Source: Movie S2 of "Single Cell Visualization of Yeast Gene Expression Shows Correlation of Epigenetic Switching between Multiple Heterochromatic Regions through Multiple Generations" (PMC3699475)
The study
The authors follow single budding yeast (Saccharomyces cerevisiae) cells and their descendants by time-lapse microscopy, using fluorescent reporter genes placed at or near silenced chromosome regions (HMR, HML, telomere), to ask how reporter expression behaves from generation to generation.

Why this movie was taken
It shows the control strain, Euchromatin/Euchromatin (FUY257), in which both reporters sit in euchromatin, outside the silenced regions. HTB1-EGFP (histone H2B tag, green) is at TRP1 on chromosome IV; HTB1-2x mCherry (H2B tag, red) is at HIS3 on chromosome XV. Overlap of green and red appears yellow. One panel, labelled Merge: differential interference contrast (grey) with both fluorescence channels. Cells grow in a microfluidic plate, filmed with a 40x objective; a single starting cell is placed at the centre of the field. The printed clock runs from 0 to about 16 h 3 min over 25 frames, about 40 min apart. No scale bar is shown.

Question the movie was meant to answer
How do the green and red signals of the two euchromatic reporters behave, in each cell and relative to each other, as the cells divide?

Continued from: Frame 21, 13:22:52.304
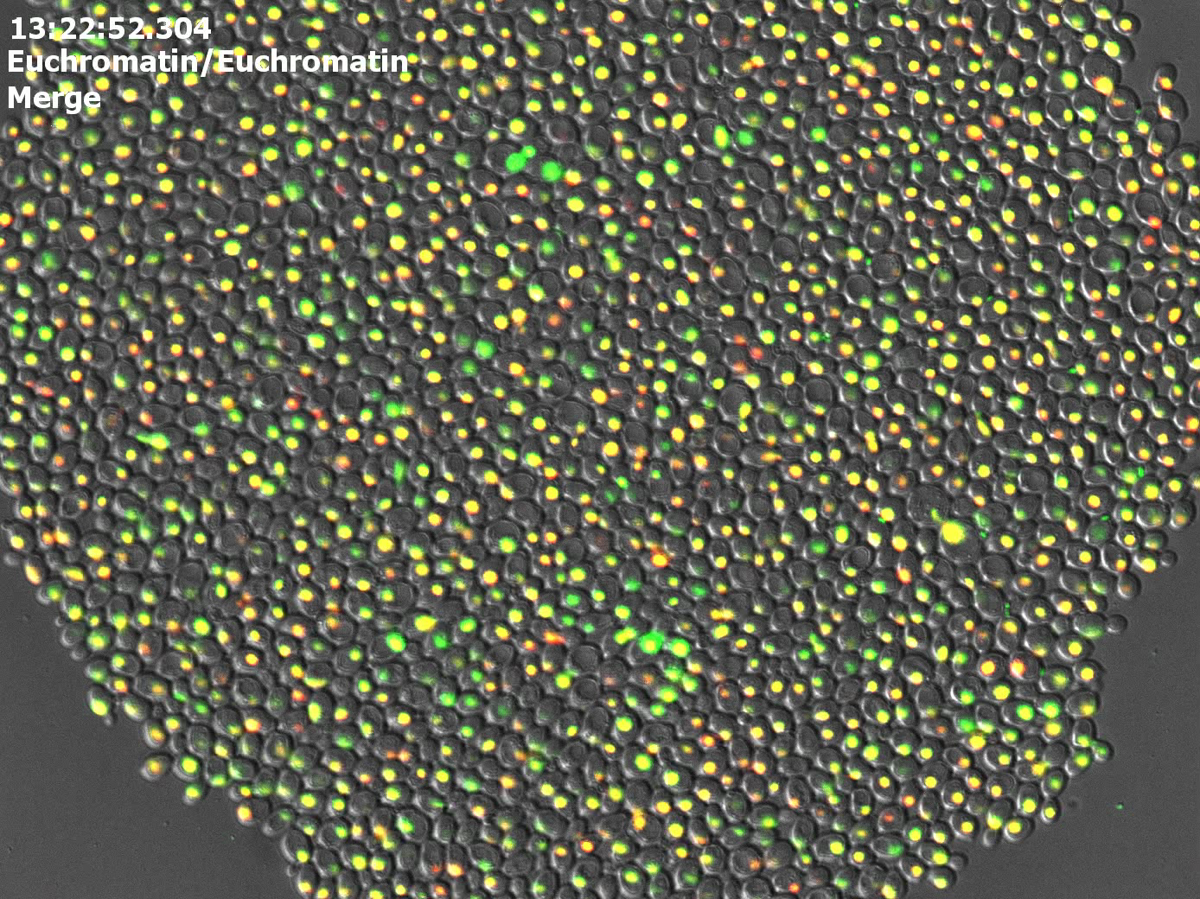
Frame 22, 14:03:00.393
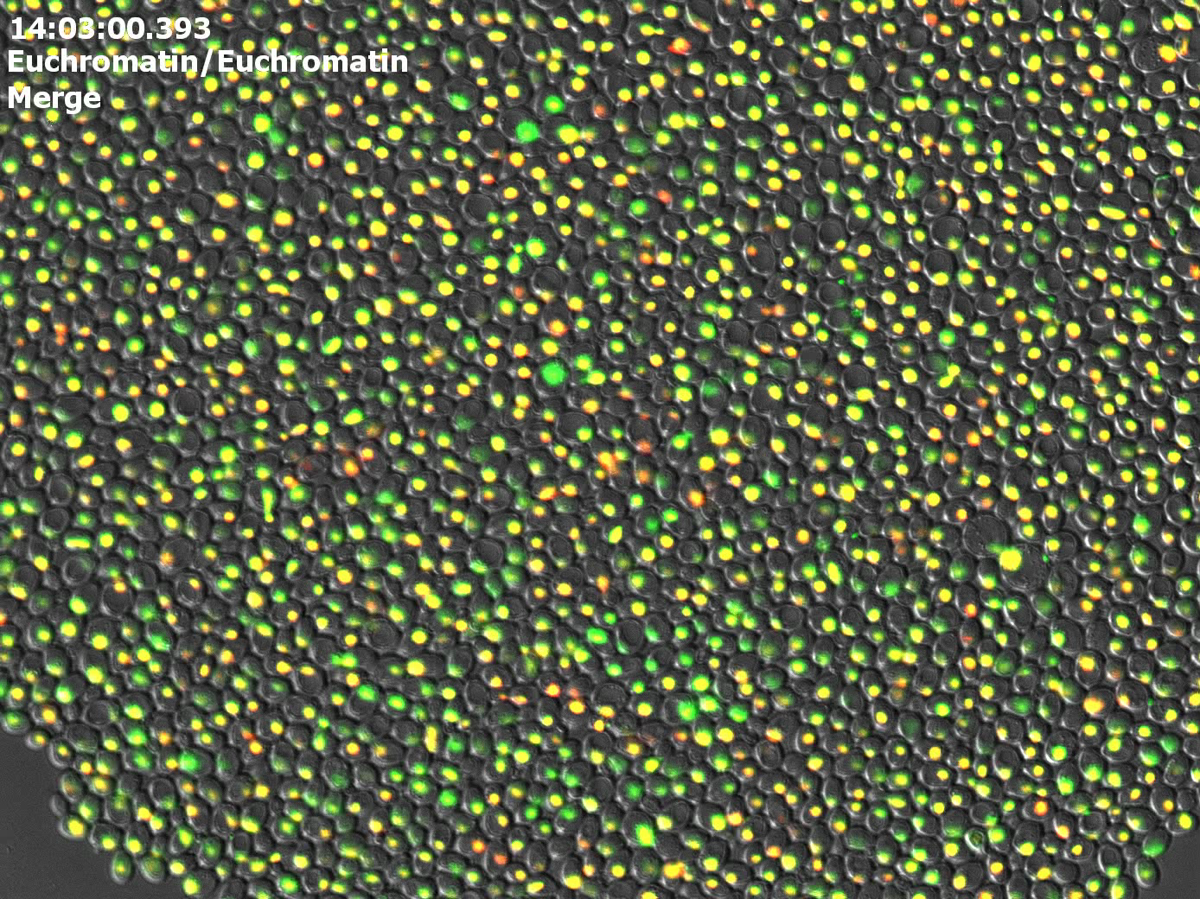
Cells throughout the colony are still growing and dividing near the earlier rate, and nearly all well-focused nuclei retain both euchromatic reporters. The two EGFP-rich groups and the very bright nucleus have moved about 12-19% farther apart in 40 minutes. An 80-minute doubling in a single layer predicts about 19%, so the interior itself is expanding and pushing most of the free margin out of view.

The lower EGFP-rich group has loosened and looks less intense, with overlapping mCherry in several nuclei and balanced cells among them. Inherited H2B-EGFP is probably being diluted while both genes stay active, although focus could contribute. The upper group has also spread. Last frame's colony-wide lean toward mCherry has swung back toward EGFP, too fast for stable histones in unsynchronised cells and consistent with focus or exposure.

The very bright nucleus still extends chromatin through the neck into its nucleus-free mother, four hours after it entered the bud, or about three cycles for other cells. Both bodies have swollen well beyond their neighbours and neither has budded again, so the cells keep growing while the nuclear cycle is stalled. A spindle or chromosome-segregation fault is likely; which one remains unknown.

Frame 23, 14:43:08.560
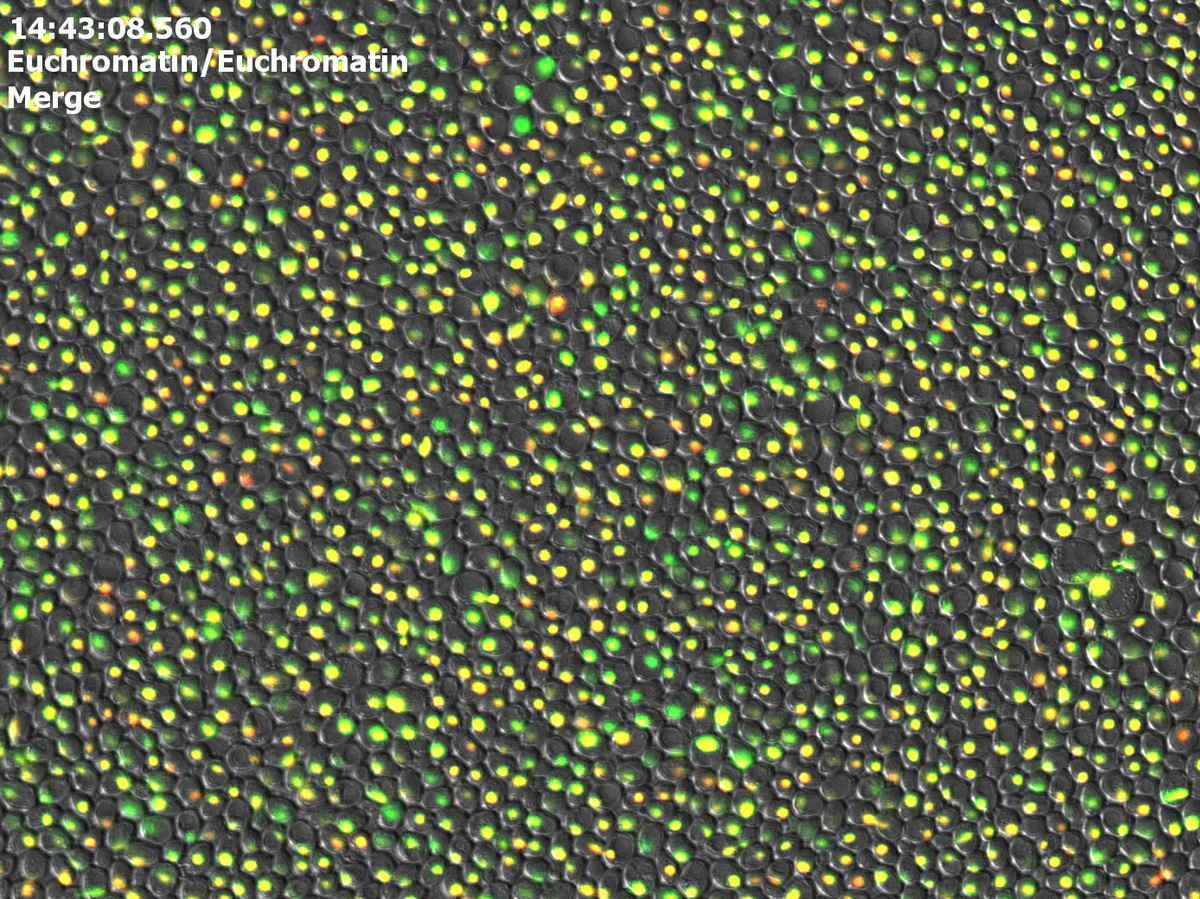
Cells across the colony keep growing and dividing, and nearly every well-focused nucleus still carries both histones. The very bright nucleus has moved about 18-20% farther from the upper EGFP-rich pair and from an mCherry-leaning cell near the centre, all tentatively tracked. In a single layer that means about 40% more area in 40 minutes, close to the 80-minute doubling. Interior growth has now pushed the free margin entirely out of view.

The lower EGFP-rich group has thinned further, and its brightest nuclei now overlap strongly with mCherry, as expected if inherited H2B-EGFP is diluted while both genes stay on. EGFP-leaning nuclei nearby, closer to the centre, are interspersed with balanced ones, not forming a sector.

The very bright nucleus still has not resolved into two about 4 h 40 min after it entered the bud. Its blurred chromatin strand still reaches into the same large, nucleus-free mother; the signal on its other side belongs to separate cells. Its chromatin area has grown about two and a half times while that of typical nuclei grew about 1.4 times, so histone has probably accumulated without division. Higher DNA content would fit but is untested.

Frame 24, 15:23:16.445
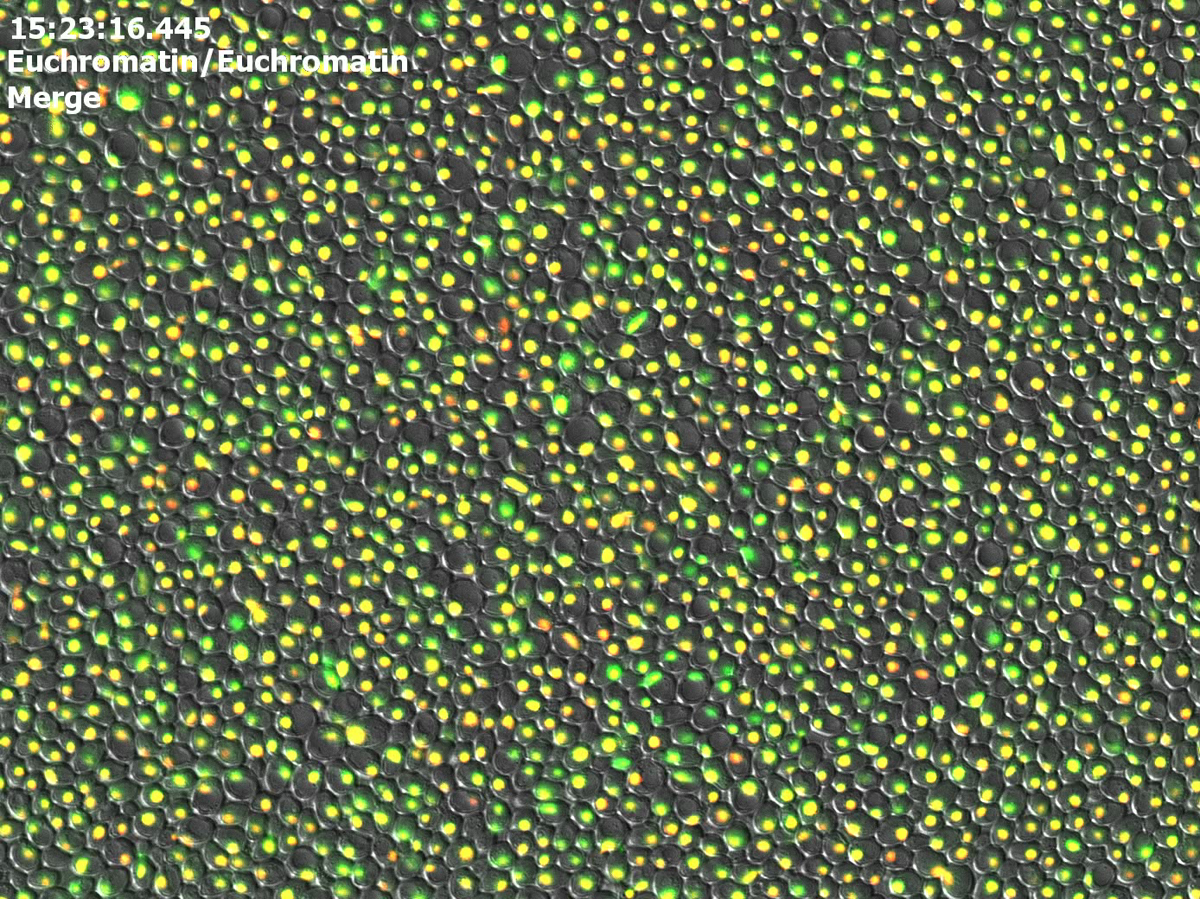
Cells throughout the field are still dividing at the earlier rate, and nearly every well-focused nucleus keeps both euchromatic reporters on. Chromatin bars near the centre and elsewhere mark cells in or near anaphase, so crowding has not arrested the interior. The cell sheet stretches unequally: neighbours separate by about 13% along one axis and 27% along the other in 40 minutes. Together that is about 40% more area, still an 80-minute doubling, so growth is becoming directional, not slower. Resistance from cells or chamber walls outside the view is a possible cause.

Balanced overlap is now more common, and diffuse EGFP-only patches are fewer. Stable histones in unsynchronised cells could not shift together this quickly, so sharper focus or channel exposure is likelier, supporting the view that those patches were not cells losing mCherry.

A loose EGFP-leaning group lies below the centre and includes one elongated nucleus. These are not the bright group seen from 12:42, which has been carried farther outward and now looks mostly balanced; they come from EGFP-leaning cells that lay closer to the centre. Balanced cells lie among them, again favouring inherited expression noise over a silenced sector. The stalled cell with the very bright nucleus has probably been pushed out of view.

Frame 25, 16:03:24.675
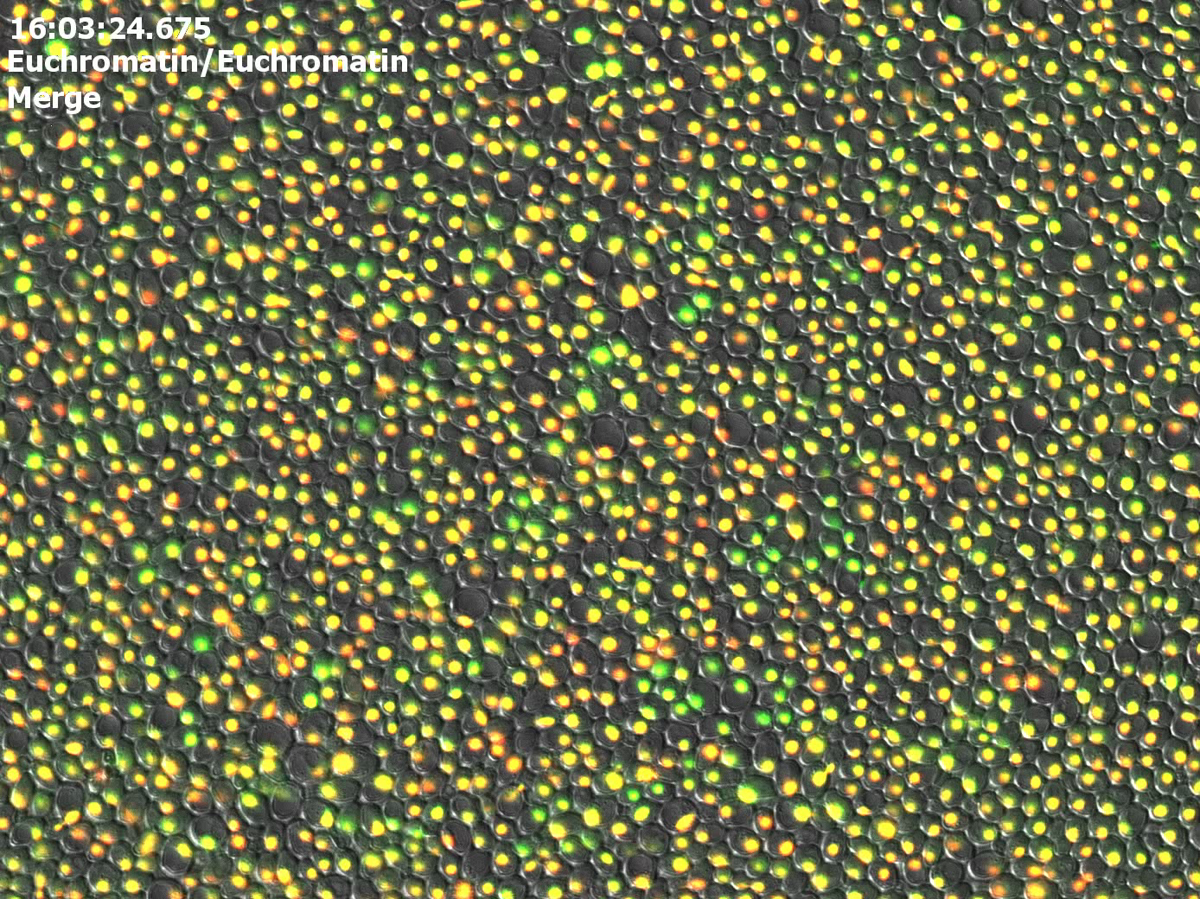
The colony is still dividing, and nearly all cells express both reporters, with small EGFP-leaning families standing out against a colony that now leans toward mCherry. An elongated EGFP-rich nucleus above the centre has become two adjacent EGFP-rich nuclei, so both daughters inherited the bias at mitosis. Both still contain mCherry.

The group below the centre persists, and a second lies to its upper right; about ten cells lean toward EGFP in each, a few of them strongly. Followed back, each patch narrows to about two cell widths at 11:22, three to four divisions ago, so kinship is likely. Several lower-group nuclei that showed no mCherry 40 minutes ago, when they were blurred, lie among nuclei that all now show some, the weakest at about a third of the typical displayed level. Lower mCherry or higher EGFP output lasting a few generations fits; loss of the mCherry gene does not.

The sheet keeps stretching unequally, about 8% along one axis and 24% along the other. That is roughly 35% more area in 40 minutes, against 40% before, so any slowing is modest and could reflect crowding. Over 16 hours, both euchromatic genes stay on in nearly every cell, with fluctuating, partly inherited ratios.

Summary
Each budding yeast cell grows a bud, passes one chromosome set into it, and hands both cells a share of its tagged H2B. Because histones are generally stable, nuclear brightness combines inherited protein with new synthesis. Two nucleated bodies at 0:00 became eight by 3:20, about 23 by 5:21, nearly 70 by 7:21, roughly 200 by 9:21 and over 500 by 11:22. After a slower start averaging about 100 minutes per doubling, the lineage kept near 80 minutes and reached about a thousand cells by 12:42. Interior cells kept dividing and pushed their neighbours outward until the colony filled the field by 14:43. Expansion then became directional, faster along one axis, but area still grew about 40% per 40 minutes until 15:23 and about 35% in the last interval.

H2B-EGFP and H2B-mCherry stayed together in nearly all well-focused nuclei. About eleven generations of dilution would have erased the founders' protein, so both genes must have kept being transcribed. Their ratio drifted modestly, and some relatives shared a bias: an mCherry lean came and went within one family between 4:41 and 7:21, and small EGFP-leaning families stood out by 16:03.

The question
Both euchromatic reporters stay on together through about eleven generations in nearly every resolvable cell, with modest ratio differences that fluctuate and are partly inherited. The movie answers this clearly for the lineage as a whole. Nuclei with EGFP but no detectable mCherry never exceed about 3%, many of them blurred, and are well under 1% at 16:03; no nuclei with mCherry but no EGFP were found before 13:22, and almost none after. In the companion movie with EGFP beside HMR, the same measurement finds about 40% of nuclei with mCherry alone at 7:21 and about three quarters at 16:03, so a real loss would have been seen.

It answers only partly for individual cells. The merge clips bright signals, colony-wide swings, at 6:01 and between 13:22 and 16:03, probably reflect focus or exposure, and crowding breaks pedigrees. This is one lineage.

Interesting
1. EGFP-leaning patches at 16:03 trace back to areas about two cells wide at 11:22, and their nuclei still contain mCherry. They are probably families sharing a lower mCherry or higher EGFP output for a few generations. I am fairly sure of kinship, not of which gene changed. Tracking them in separate, unclipped channels would show how many generations the bias lasts.

2. One cell budded soon after 9:22 and by 10:02 most of its chromatin lay in the bud. That nucleus never divided over the next 4 h 40 min, about three and a half cycles for its neighbours; it grew and brightened with both histones while a strand reached into the nucleus-free mother and both bodies swelled. I am confident of the failed segregation, not the cause: a misplaced spindle or a trapped chromosome bridge are candidates. Spindle and neck markers with frequent z-stacks, plus DNA staining, would separate them.

3. After 14:43 the cell sheet expanded about twice as fast along one axis as the other, or more, with little loss of area growth. Resistance outside the field, from chamber walls or the colony's own shape, may explain this; confidence in the cause is low. A wider field showing the chamber edges would test it.

